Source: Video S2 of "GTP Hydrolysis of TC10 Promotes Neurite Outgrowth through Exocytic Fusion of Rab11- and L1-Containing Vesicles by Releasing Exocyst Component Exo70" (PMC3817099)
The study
The authors use FRET biosensors, knockdown and live imaging in PC12 cells, N1E-115 neuroblastoma cells and rat hippocampal neurons to ask how the Rho family GTPase TC10 acts in vesicle traffic and neurite outgrowth.

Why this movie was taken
To follow TC10 activity at the plasma membrane after nerve growth factor (NGF) is given to naive PC12 cells (rat). The cells express Raichu-TC10/K-RasCT, a TC10 activity sensor targeted to the plasma membrane, were starved for 30 min and then given 50 ng/ml NGF. One panel, inverted fluorescence microscope, 60x objective, 4 x 4 binning. Colour is the FRET/CFP ratio in eight steps from blue (low TC10 activity) to red (high); brightness is the mean FRET and CFP signal. Images every 2 min. The printed clock is in minutes, -10 to 60, with NGF presumably added at 0; the caption mentions only 20 min after NGF. Scale bar 10 µm per the caption, not visible in the two frames checked.

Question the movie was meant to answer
Does TC10 activity at the plasma membrane change after NGF, and if so when and where in the cell?

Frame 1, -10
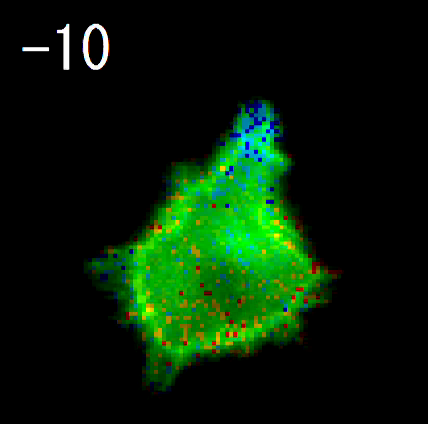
The plasma membrane of this naive PC12 cell holds TC10 at an intermediate, resting level of activity, before the presumed NGF addition. PC12 cells are rat chromaffin-tumour cells that grow neurites when NGF activates its receptor TrkA. That growth needs new membrane, delivered by exocytic vesicles. In other work, GTP-bound TC10 binds the exocyst subunit Exo70, helping tether vesicles, and GTP hydrolysis by TC10 has been linked to their fusion. Raichu-TC10 raises FRET when its TC10 is GTP-loaded and binds the sensor's effector domain. The K-RasCT tail anchors it to the plasma membrane, so the ratio reports the local balance of activating GEFs and inactivating GAPs there, rather than where endogenous TC10 resides. NGF will test whether that balance shifts.

The cell is spread and polygonal, with short corner protrusions but no long neurite, and its sensor signal is strongest along much of the margin, as expected for a membrane probe. Activity is mid-range over most of the body but clearly lower in one broad, blunt protrusion, perhaps because GAP activity is higher there. Isolated extreme values, especially at dim edges, are probably ratio noise. One frame cannot show whether this pattern is stable.

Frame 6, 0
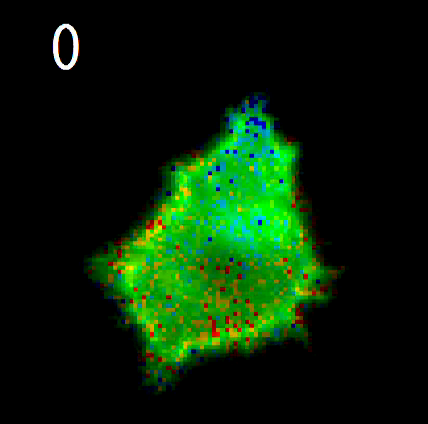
The starved cell holds TC10 near its resting balance across the ten minutes leading up to the presumed NGF addition: most of the surface stays mid-range. The ratio edges up across the cell at clock -4 and again at clock 0, most visibly as high values along the margin, but it fell back in between, so I would not call this activation. The low-activity zone at the end of the blunt protrusion persists throughout, which makes a real regional difference more likely than chance noise. It is smallest at clock 0, which fits the small cell-wide rise at that time point.

The cell's edge is not resting. One flank of the protrusion advances and fills in its concave side, turning a narrow neck into a broad wedge, probably through Rac-driven actin protrusion, although actin is not labelled. The new flank passes through low values early on and then settles at mid-range. Membrane can therefore spread here without a sustained cell-wide TC10 change, and any NGF effect must exceed this baseline variation.

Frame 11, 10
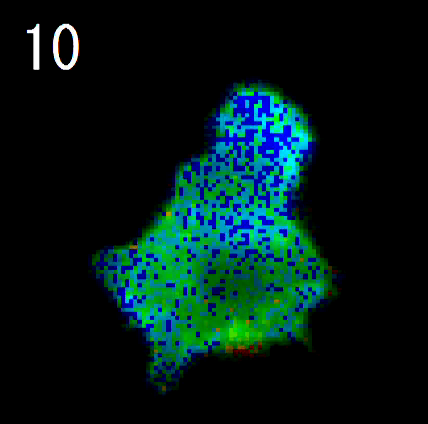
After the presumed NGF addition, the cell lowers TC10 activity across its whole plasma membrane. The ratio barely changes by clock 2, turns down by clock 4, and is lowest at clock 8, when low values cover about two thirds of the cell instead of under a tenth. This far exceeds the earlier baseline flicker. By clock 10 the main body has partly recovered while the protrusion stays mostly low, which argues against steady bleaching, though without a vehicle control a pH or handling effect cannot be excluded.

The simplest reading is that TrkA signalling tips the balance toward GTP hydrolysis, through more GAP or less GEF activity; at the leading edge of HeLa cells, p190RhoGAP has been linked to TC10 regulation (PMC8445963).

The protrusion reaches the lowest level, but it started low and sits near the floor of the ratio scale. The larger drops are in the upper body and a side corner, which go from mid-range to mostly low. The opposite margin falls too, yet keeps the highest values. Meanwhile the protrusion broadens from a narrow tip into a rounded lobe. Growth factor-driven actin probably spreads the lobe, and TC10 hydrolysis there could help vesicles fuse and supply membrane, but neither actin nor fusion is visible here.

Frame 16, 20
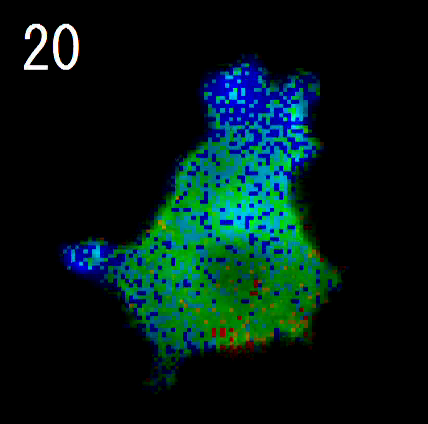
The cell now recovers unevenly, so that low TC10 activity is concentrated in its protruding ends. The rear of the body, toward the opposite margin, is nearly back to its earlier level by clock 18, with scattered high values spreading inward from that margin. The upper body recovers only partly and dips slightly again at clock 20. The cell already had a front-to-back difference before NGF; the response has steepened it.

A side corner of the cell pushes out a new process from about clock 14, and by clock 18 to 20 its swollen tip is almost uniformly low. That corner was mid-range before NGF and mostly low by clock 8, so here the fall precedes growth by several minutes. Most of the membrane fell at the same time without growing, however, so I cannot say that the drop triggers growth. The main protrusion also stays low as its rounded end divides into two lobes, probably through separate patches of actin assembly. The thin lower corner, which does not extend, remains mixed, so thinness alone probably does not explain the low ratio.

Local GAP activity at these tips could keep TC10 hydrolysing GTP where arriving vesicles fuse and add membrane, though fusion remains unseen.

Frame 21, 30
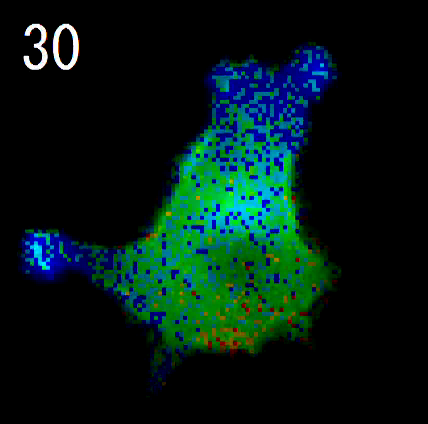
The cell now keeps a stable TC10 gradient while its ends remodel: the rear of the body holds mid-range activity, the upper body stays somewhat below its pre-NGF level, high values persist near the opposite margin, and both the main protrusion and the side process stay low. The early NGF response has thus left a lasting, steeper version of the regional difference that the cell had at the start.

The side process lengthens in steps, narrowing, pausing until about clock 26, then extending again with a swollen tip. The outer part of its shaft also becomes low, so the low zone now reaches beyond the tip. Pulsed actin assembly and intermittent membrane delivery could both produce such steps.

The main protrusion pulls back one lobe and a side bulge by clock 24, briefly has a single slanted end, then divides again by clock 30. Its end remains low throughout, so low TC10 activity does not mark only advancing membrane. The non-extending lower corner swings between mostly mid-range, at clock 26 to 28, and largely low at clock 30. Its signal is dim, so this is probably fluctuation, and it does not settle low as the two ends do.

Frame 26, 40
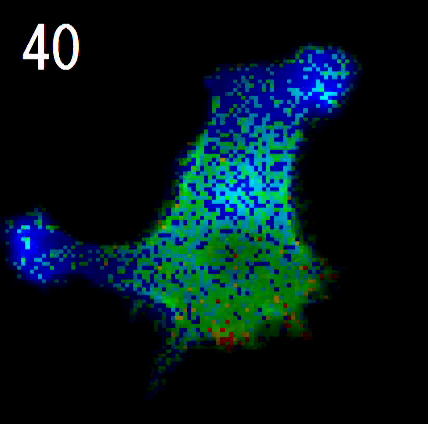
The cell keeps its TC10 gradient while concentrating growth at two ends. In the main protrusion, the outer lobe advances from about clock 32 and swells, while its partner fluctuates and ends as a small, dim corner, as if the lobes compete for actin or membrane. The side process pushes out further and its tip broadens, reaching the limit of the view by clock 38, so any later extension is hidden; its shaft is thicker by clock 40. Both tips stay low and by clock 40 give a strong sensor signal, so dim-signal noise cannot explain their low ratio. That signal probably reflects thicker or folded membrane, perhaps supplied by exocytosis, but fusion is unseen.

High values persist near the opposite margin. At clock 40 the ratio dips in every region together, from the upper body to the rear, with low values covering about 60% of the cell instead of just under half at clock 38. A dip this synchronous is not a local effect of internal membrane beside the nucleus; it could be a brief whole-cell change or a shift in measurement, and one time point cannot establish a second fall.

The non-extending lower corner alternates between largely mid-range, at clock 32 and 36, and mixed values, without staying low like the two ends, so thinness alone still explains the gradient poorly.

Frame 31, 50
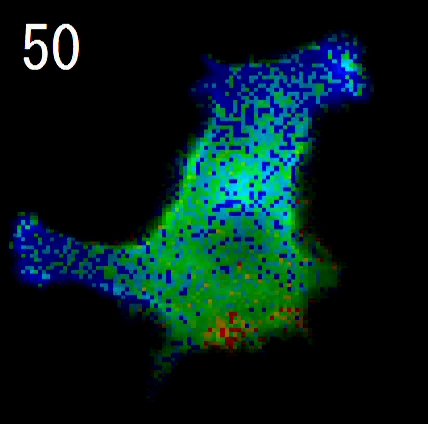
The cell now reshapes its two low-activity ends more than it lengthens them, while the TC10 gradient holds. The whole-cell dip at clock 40 reverses by clock 42 to 44; a smaller one at clock 48 partly reverses by clock 50, so neither is a lasting second fall.

The main protrusion's outer lobe rounds up at clock 42, merges into a broad front by clock 44, then narrows and spreads outward again by clock 50. Its partner puts out small spikes at clock 50 while the outer lobe also extends, which weakens my competition idea. The side process loses its bulbous tip by clock 46 and ends as a flatter, triangular end. Its foremost edge lies at or beyond the limit of the view until clock 48, so its greatest reach is unknown; by clock 50 it has drawn back just inside. This probably reflects actin-driven spreading and retraction, as at an immature growth cone.

Both tips stay low as they flatten and that of the side process dims, so swelling or folded membrane does not explain their ratio. High values persist near the opposite margin, consistent with regional GEF-GAP differences.

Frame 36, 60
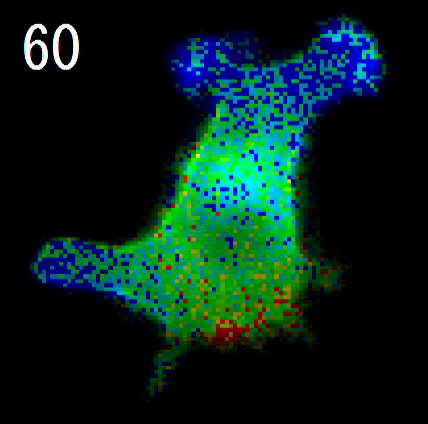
The cell ends the hour by enlarging its forked main protrusion while shortening the side process, and TC10 stays low at all three ends. The partner lobe grows from a spiky corner into a rounded lobe by clock 56 and broadens by clock 60 as the outer lobe also advances and swells, further evidence against competition between them. The side process retracts mostly by clock 54, then holds a blunt end, probably because actin assembly or adhesion weakened there. Its tip stays mostly low during retraction, so low TC10 activity marks these dynamic ends without dictating growth.

Behind them, the low values thin out in the upper body and the side process's shaft at clocks 58 to 60, while high values thicken at the opposite margin and scatter into the lower body. This could be a late rise in TC10-GTP, perhaps from greater GEF activity. It rests on two time points that, outside the rear, stay close to earlier fluctuation, and unequal bleaching of the sensor's fluorophores could contribute. Overall, an early whole-cell fall after the presumed NGF addition gave way to recovery at the rear, incomplete recovery in the upper body and lasting low activity at the remodelling ends.

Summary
TC10 acts as a GTP switch in exocytosis: in other work, TC10-GTP helps tether vesicles through Exo70, and hydrolysis is linked to fusion (PMC8445963). The sensor reports the GEF-GAP balance at the plasma membrane. From clock -10 to 0 this starved PC12 cell held mid-range activity, except for a low zone in one blunt protrusion. After the presumed NGF addition, activity turned down everywhere by clock 4 and was lowest at clock 8, when low values covered about two thirds of the cell. The rear of the body nearly recovered by clock 18, the upper body only partly, and the protrusion stayed low. A side corner grew out from about clock 14 and its tip was low by clock 18 to 20. Through clock 60 both ends remodelled: the main protrusion repeatedly forked and merged, and the side process extended in steps, passed the limit of the view, then shortened. Their tips stayed mostly low throughout. The opposite margin dipped with the rest of the cell, then regained high values that thickened late. The cell's visible footprint grew by about 40% between clock 0 and 60. Vesicle fusion and actin were not labelled, so their roles are inferred.

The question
Partly answered. TC10 activity at this cell's plasma membrane falls after the presumed NGF addition, from about clock 4 to a minimum at clock 8. The protrusion reaches the lowest level, but it was already low; the larger drops are in the upper body and the side corner. The frames at clock 30, 40 and 60 show low activity persisting at the protruding ends, with high values at the opposite margin and an upper body still somewhat below its starting level. NGF therefore seems to combine a whole-cell fall with a steepening of an existing gradient. The companion movie of a PC12 cell after 24 h in NGF shows the same arrangement, with lower activity at neurite tips than near the cell body, while a thin branch near the neurite's base is not low. The cause is less certain, because this is one cell without a vehicle control, and bleaching could affect late ratios. The movie shows neither that hydrolysis drives fusion nor that it drives growth.

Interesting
1. The protrusion that later enlarges and forks already had low TC10 activity at clock -10, but the corner that grew the side process was mid-range then and became low only after NGF, before it extended. Low activity before NGF is therefore not required for outgrowth, though low activity at the time of growth might be. I am confident of the pattern in this cell, not of its meaning, since most of the membrane also fell without growing. Mapping activity in many cells against later outgrowth, with GAP knockdown, would test this.

2. The side process's tip stayed mostly low while extending and while retracting. Low activity may mark membrane turnover, including endocytosis, rather than net growth. I am fairly confident of the dissociation in this cell. Pairing the sensor with pHluorin-tagged vesicle cargo and an endocytic marker, plus a nonbinding control sensor, would test it.

3. The bright zone beside the nucleus shifts steadily toward the main protrusion, starting before NGF, and the dim area that is probably the nucleus appears to follow, while the rear margin barely moves. Golgi or recycling endosomes may be orienting toward growth, or the cell's contents may be drawn forward as it elongates; simple movement of the whole cell is unlikely. I am confident of the bright zone's shift, not of its identity. Labelling the nucleus, Golgi and Rab11, then disrupting microtubules, would help.

